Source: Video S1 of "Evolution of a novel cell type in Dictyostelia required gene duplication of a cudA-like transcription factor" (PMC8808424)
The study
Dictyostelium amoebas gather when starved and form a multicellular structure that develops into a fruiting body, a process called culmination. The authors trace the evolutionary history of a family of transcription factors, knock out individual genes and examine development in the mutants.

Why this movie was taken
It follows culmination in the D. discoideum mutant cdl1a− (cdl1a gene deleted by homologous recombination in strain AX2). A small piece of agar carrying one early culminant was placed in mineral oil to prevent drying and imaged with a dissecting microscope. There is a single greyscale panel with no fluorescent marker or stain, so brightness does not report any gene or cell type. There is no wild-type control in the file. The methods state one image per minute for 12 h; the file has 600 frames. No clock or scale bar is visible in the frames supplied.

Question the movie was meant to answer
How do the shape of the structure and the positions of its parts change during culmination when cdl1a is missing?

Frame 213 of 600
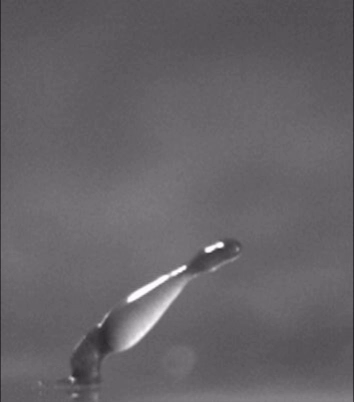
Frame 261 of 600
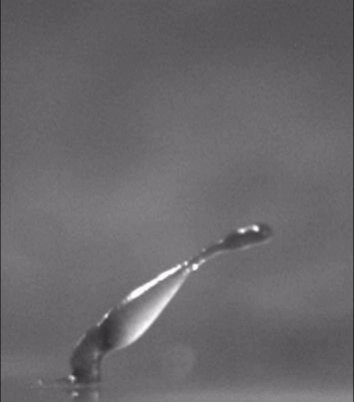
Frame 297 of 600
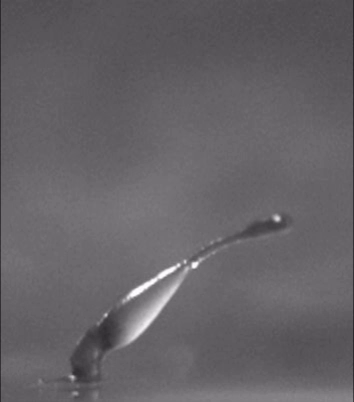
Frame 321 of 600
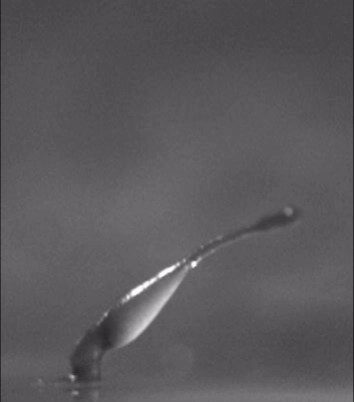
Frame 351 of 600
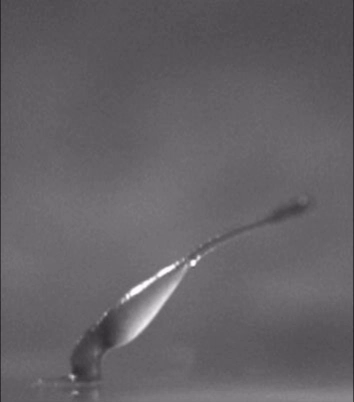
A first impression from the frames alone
The tip leaves the probable prespore mass behind but stays joined to it and keeps extending. Seen: the front end of the mass stays near one place while the tip travels far beyond it. Almost all added length lies in the strand, the mass keeps its taper, and no cells visibly climb. Known: in wild type the prespore mass rises with the growing stalk, and upper-cup cells help lift it. Inference: the tip can probably keep building stalk without the mass following, so the failure may lie at the tip-mass border (missing upper-cup function, poor grip on the stalk, or lost response to tip signals) and not in stalk making. Tip and mass move together until about frame 195, so coupling is lost at a definite stage and is not absent from the start. One culminant with no control cannot tie this to cdl1a.

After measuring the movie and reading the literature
Slime mould tip leaves its spore mass behind
In the one mutant slime mould structure filmed, the tip keeps extending a thin strand while the mass of probable future spores stops part-way and stays put, which is the main defect the paper itself describes and attributes to missing cup cells.

What cannot be tested comes first: the movie shows one mutant structure, with no wild type in oil, no rescue and no marker. It shows how the shape changes, not why.

In this structure (1 of 1) the body first lengthens as a whole and its rear rises on a dark foot. Between about frames 171 and 190 the pale middle mass stops. Its rear shading border halts near frame 173 and its front border near 185-190. The tip does not stop. A waist narrows behind it from about 17 to 8 px between frames 219 and 243, and a thin strand appears. From frame 297 to 519 the tip centroid moves about 106 px in projection, while the front of the mass slips only a few px backwards. The reader's observation holds, with the split starting slightly earlier than stated.

Is the strand stretched? Five of five bright surface marks moved at most 1.4 px, all towards the base, while the tip moved about 50 px outward (frames 297-387). Length is therefore added near the tip. After about frame 405 the outer three marks can no longer be followed. Whether stalk cells lie inside the strand is not visible here. The late gap in the strand is defocus.

One measurement weakens a clean stop: the rear shading border shifts by 2-8 px between frames 221 and 269. The outline there does not visibly move, so this is probably shading, but a small rise remains possible. The mass also thins slightly.

The inference that stalk making continues and lifting fails is supported mostly by the paper. The authors state that the prespore mass did not follow the tip and cite this video. Their stills show the same shape in air and lifted heads in wild type, which argues against an oil artefact. The cup marker is almost absent, the stalk at the mutant tip stains normally, the protein lies at the prespore-prestalk border and in both cups, and the restored gene restores lifting. Cup precursors remain in the stranded mass. Surgical cup removal was already known to cause the same failure, and the upper cup had been called a motor.

The reader's narrower idea, a fault at the tip-mass border, is not shown. Both cups are missing, and a fault in the prespore mass or a held foot is not excluded.

The nearest paper is the source itself. What is left as new is the timing of the stall and the stationary marks, in one structure. This is the paper's headline phenotype, so novelty and interest are low.

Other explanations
1) The strand is stretched sheath without stalk cells. Against: five of five marks do not move outward while the tip moves about 50 px, and Calcofluor/phase images show a normal stalk at the mutant tip (Fig 4B). The marks are on the surface and say nothing about stalk cells inside. About 0.04.
2) Oil or handling stalls the mass. No wild type in oil exists, so the direct test cannot be run; but mutants in air show the same shape and wild type does not (Fig 2A). About 0.04 as sole cause; it may change the timing.
3) The fault is in the prespore mass (early maturation, lost response to tip signals). Not excluded by the movie. About 0.1.
4) Foot or mass held to the agar: the foot is thick and static after about frame 173; not tested. About 0.05.
5) Drift or focus illusion. Against: drift of 2-3 px, tip travel over 100 px; focus explains only the apparent gap in the strand. About 0.01.

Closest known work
Nearest: PMC8808424 (source, opened): same strain, same movie, same conclusion. Left as new: only the frame at which the mass stops and the stationary marks on the strand, in one structure. 
PMC9117722 (opened): restates that in cdl1a nulls ecmA/ecmB cells disperse in the mass and later form a side branch. 
PMC2845816 (opened): cites Sternfeld 1998 for the upper cup as a motor lifting the spore head; no cdl1a. 
PMC6198379 (opened): cup cells supposed to aid lifting; transcriptomes. 
Sternfeld 1998: not found in the search, known only through those citations; surgery instead of a gene. 
PMC3640940, PMC1431509 opened: other D. discoideum mutants; no matching stall in the passages read. 
PMC2726288 (search result only): slugs break up leaving an immotile prespore mass, an earlier stage.

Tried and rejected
Later lifting of the mass: none seen to frame 599. A break in the strand: rejected after filtering. Uniform stretching of the strand: rejected by five of five marks for frames 297-387; not testable for the outer three after about 405. Repeated frames: odd and even neighbouring frames differ equally (medians 2.03 and 2.01), none is nearly identical, so the stated doubling was not detected; times are given in frames only. Literature: searches 12, 13, 18, 23, 24, 27 gave nothing closer than the source paper.

